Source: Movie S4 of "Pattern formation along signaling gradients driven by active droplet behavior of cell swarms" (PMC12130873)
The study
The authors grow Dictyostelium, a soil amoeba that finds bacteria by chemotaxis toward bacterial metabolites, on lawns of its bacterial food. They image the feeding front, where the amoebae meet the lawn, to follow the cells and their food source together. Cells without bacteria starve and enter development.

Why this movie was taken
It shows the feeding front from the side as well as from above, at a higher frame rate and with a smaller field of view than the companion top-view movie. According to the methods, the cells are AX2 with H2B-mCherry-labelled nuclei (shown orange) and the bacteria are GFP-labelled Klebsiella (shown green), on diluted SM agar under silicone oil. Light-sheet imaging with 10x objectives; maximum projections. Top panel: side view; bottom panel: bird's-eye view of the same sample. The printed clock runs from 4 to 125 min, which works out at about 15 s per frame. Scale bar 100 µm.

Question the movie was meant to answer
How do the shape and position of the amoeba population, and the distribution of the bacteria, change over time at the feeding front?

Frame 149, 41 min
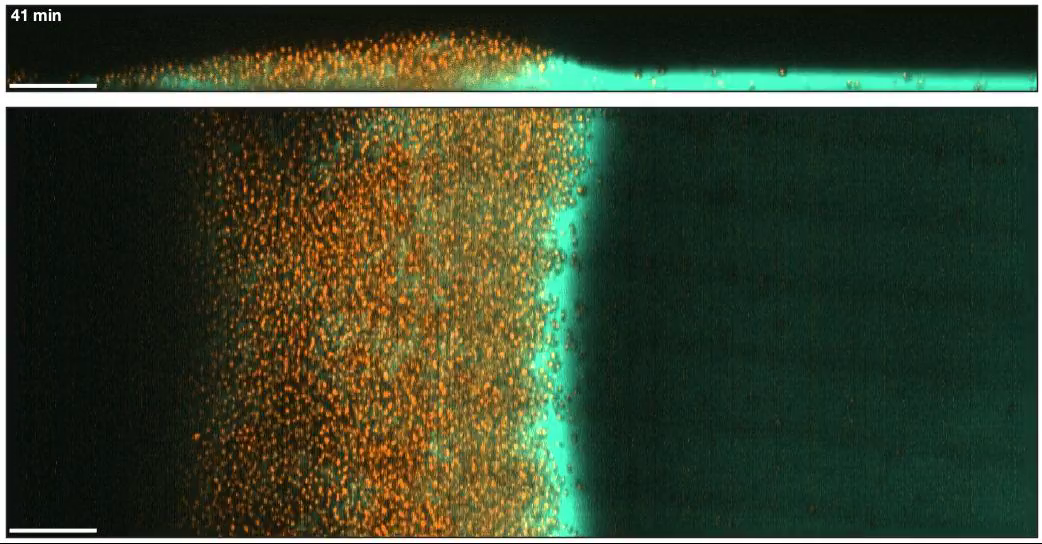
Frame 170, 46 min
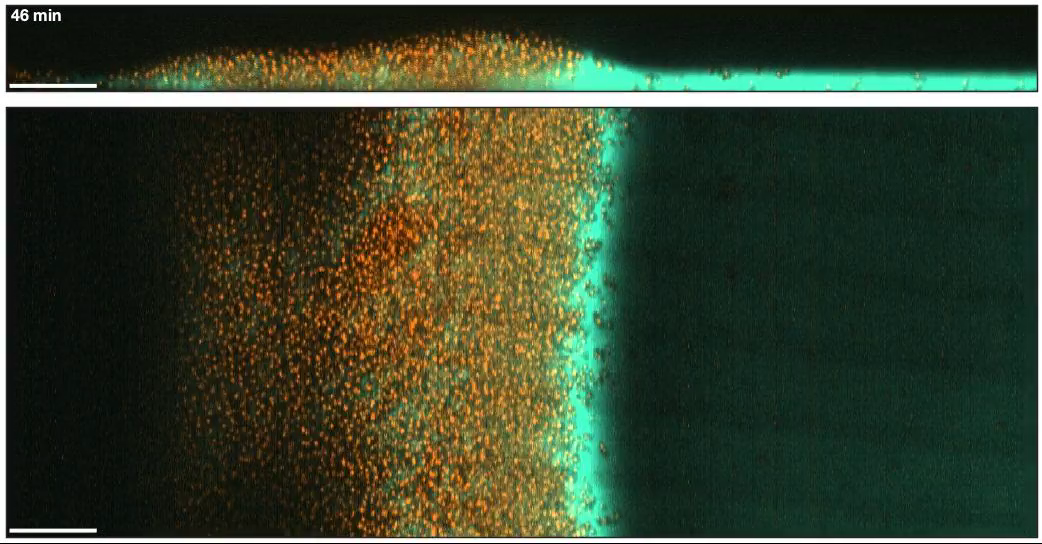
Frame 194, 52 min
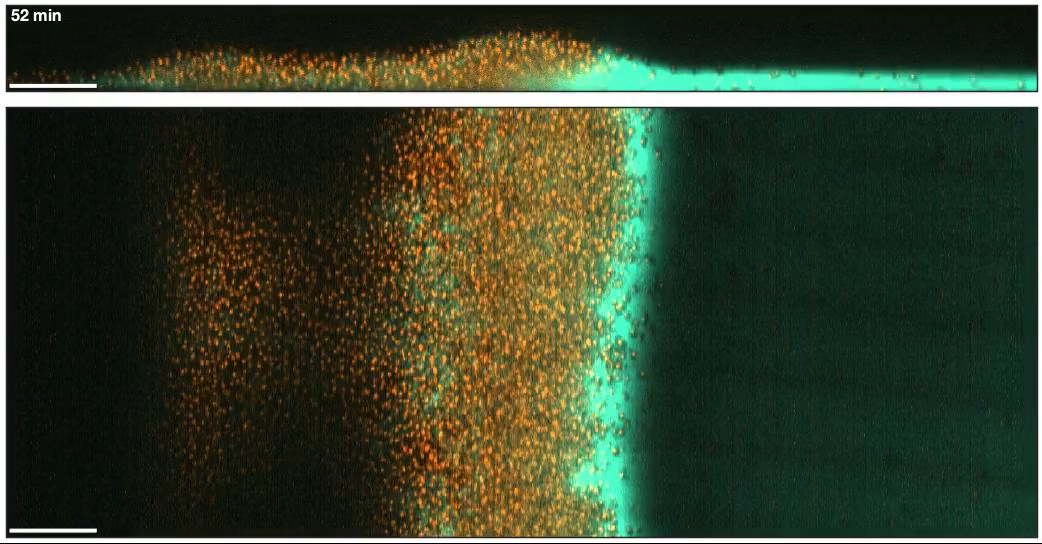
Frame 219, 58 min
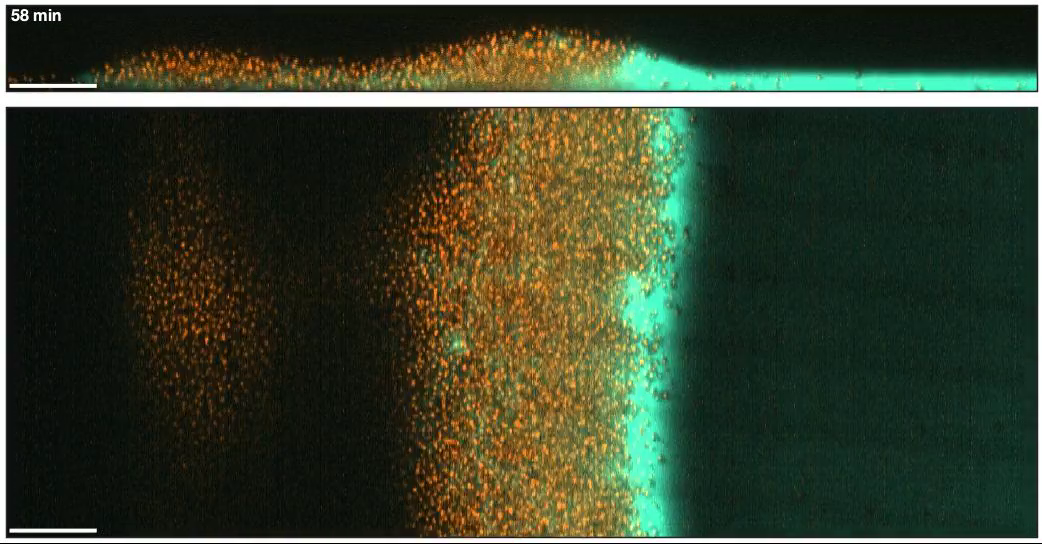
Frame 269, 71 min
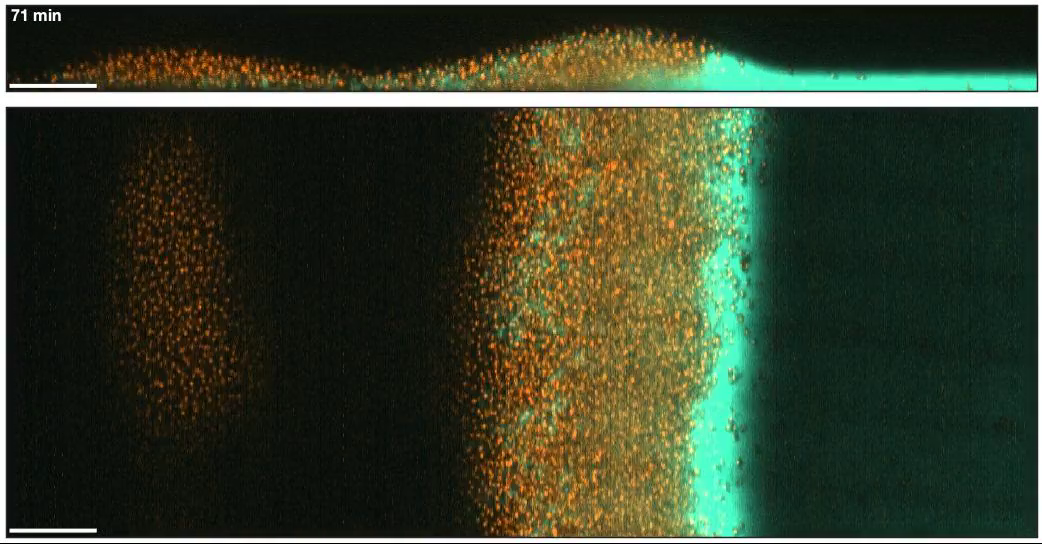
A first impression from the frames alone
Rear amoebae turn round and crawl away from the food, splitting the mound by two opposite streams. Seen: the rear edge stalls near 41 min. Rear surface nuclei then move away from the lawn while nuclei on the band's rear slope hurry toward it. The middle drains, and two humps with a thinning saddle appear by 52 to 58 min. Known: loss of a bacterial attractant should remove bias and give stopping or random walking, not coherent reversal. Inference: a second influence acts on the rear cells. Candidates are an oxygen or waste gradient, repulsion from a degraded or secreted product, mutual attraction, or a surface-tension-like flow that pulls a stretched mound into two domes.

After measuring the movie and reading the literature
Rear amoebae stream backwards as swarm splits
In one filmed splitting of a feeding amoeba swarm, the surface cells at its back did not just stop: they streamed away from the food about as fast as the surface cells ahead of them ran towards it, while cells near the floor hardly moved.

A feeding swarm of Dictyostelium moves as a mound towards its bacteria and from time to time leaves a clump behind. The first reader said the clump forms because rear cells turn round. For the surface cells of this one event, the reversal is real; its cause is untested.

Kymographs show one moving band forking into two at about 34-41 min. Before the fork surface nuclei move towards the food. From about 39-41 min those in the rear reverse, reaching 10-18 µm/min backwards, while nuclei just ahead go forwards at about 9-20 µm/min. At two rear positions 8 of 8 strips of the field show backward motion (-10.8±0.9 and -13.6±1.0 µm/min); at a forward position 8 of 8 show forward motion (+13.0±0.3). Pairing frames far apart removes the signal. Matching single nuclei gives the same direction but only 49-63% moving back, so these are dominant, not mean, speeds. The floor layer is nearly still, and the rear gains cross-section while the saddle drains. Sinking, flattening and drift are therefore unlikely.

Why they reverse is inferred. At onset the flow is one-way and runs down a slope that still rises towards the band, so no rear hump is needed to draw the cells. For about 8 min the turning point lies within about 20 px of a trough in bacterial signal, with leftover bacteria behind it; this holds at 4 of 10 time points and fails later. A locally reversed food gradient, which the paper reports in general, is thus a candidate missing from the reader's list. Later the leftover signal fades but the stream goes on, and at about 78 min flow converges on the clump, as attraction or surface tension predicts. A crude capillary test was null.

The paper studies this very splitting and explains it by loss of guidance plus surface tension. Its text says rear cells slow to around zero. Its plots show the rear edge at about -2 to -5 µm/min and negative surface speed far behind the peak. Its velocity map of this dataset starts at zero, leaving the rear flat purple, and the model rear edge never retreats. So splitting is known and slight retreat is plotted; the fast return stream is not described in what I read. Elsewhere I found only weaker rearward motion: by eye in S3, narrow in S8. A similar return flow is known in confined cell aggregates. Three searches found no closer case. Next step: redraw the authors' 3D tracks with a signed scale against leftover bacteria.

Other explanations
1. Surface tension or retraction alone, no chemical cue (about 25%). For: shear profile, mass gain, later convergence, rounding. Against: reversal starts on a still-rising slope; the capillary test is null.
2. Mutual attraction by a secreted signal (about 10%). For: late convergence. Against: one-way flow at onset. cAMP unlikely, since acaA- swarms shed normally (paper).
3. Chemorepulsion (AprA-like), or oxygen or waste gradient (about 15%). For: one-way flow at onset; continued flow after the leftover bacteria fade. Against: a fixed outward gradient does not predict later convergence. Untested.
4. Passive sinking, flattening or drift (under 5%). Against: opposite streams in one frame, still floor, rear area gain.
5. Projection: only the visible surface reverses (partly true). Deep cells hardly move, so 'rear cells turn round' holds for the surface layer only. Whether cells crawl or are carried is untested.

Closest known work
Nearest: PMC12130873 (source, opened). Same event: splitting, near-zero or slightly negative rear speed, local reverse bacterial gradient, droplet model. What is left as new: a surface return stream at about the forward speed, seen in one event, over a near-still floor; the model rear does not retreat.

PMC11285874 (opened, selected passages): confined cell aggregates show inward 'retrograde' flow above the surface with outward motion at the substrate, modelled as active droplets. Same kind of return flow. Different: cultured cells on adhesive islands, far slower (about 15 µm/h), no food gradient, no splitting.

PMC5821085, PMC3595242 (abstracts only): AprA chemorepulsion in Dictyostelium, a possible cue, not tested here. PMC5040479 (abstract only): passive film dewetting into a drop, a physical analogue.

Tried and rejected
Lawn registration for drift failed (sd 27 px), not used. Single-nucleus matching: same sign, low polar order (0.1-0.27), pixel-quantised; weak support only, and at frame 151 there was no net direction (median 0). Capillary third-derivative and slope regressions weak or null. Trough-flip match fails from frame 186 on (6 of 10 time points). Row-wise lateral flow in the clump was noisy, no claim. 'Uniform outward flow' rejected for late times, 'converging flow' rejected for onset. Side view at frame 220, x=200-320 px disagrees in sign with the top view, at low prominence; at frame 240 the side view is negative again at x=120-240. Side-view max projection mixes depths across the field, so layer speeds are approximate. Vertical illumination stripes were removed with a running temporal mean.

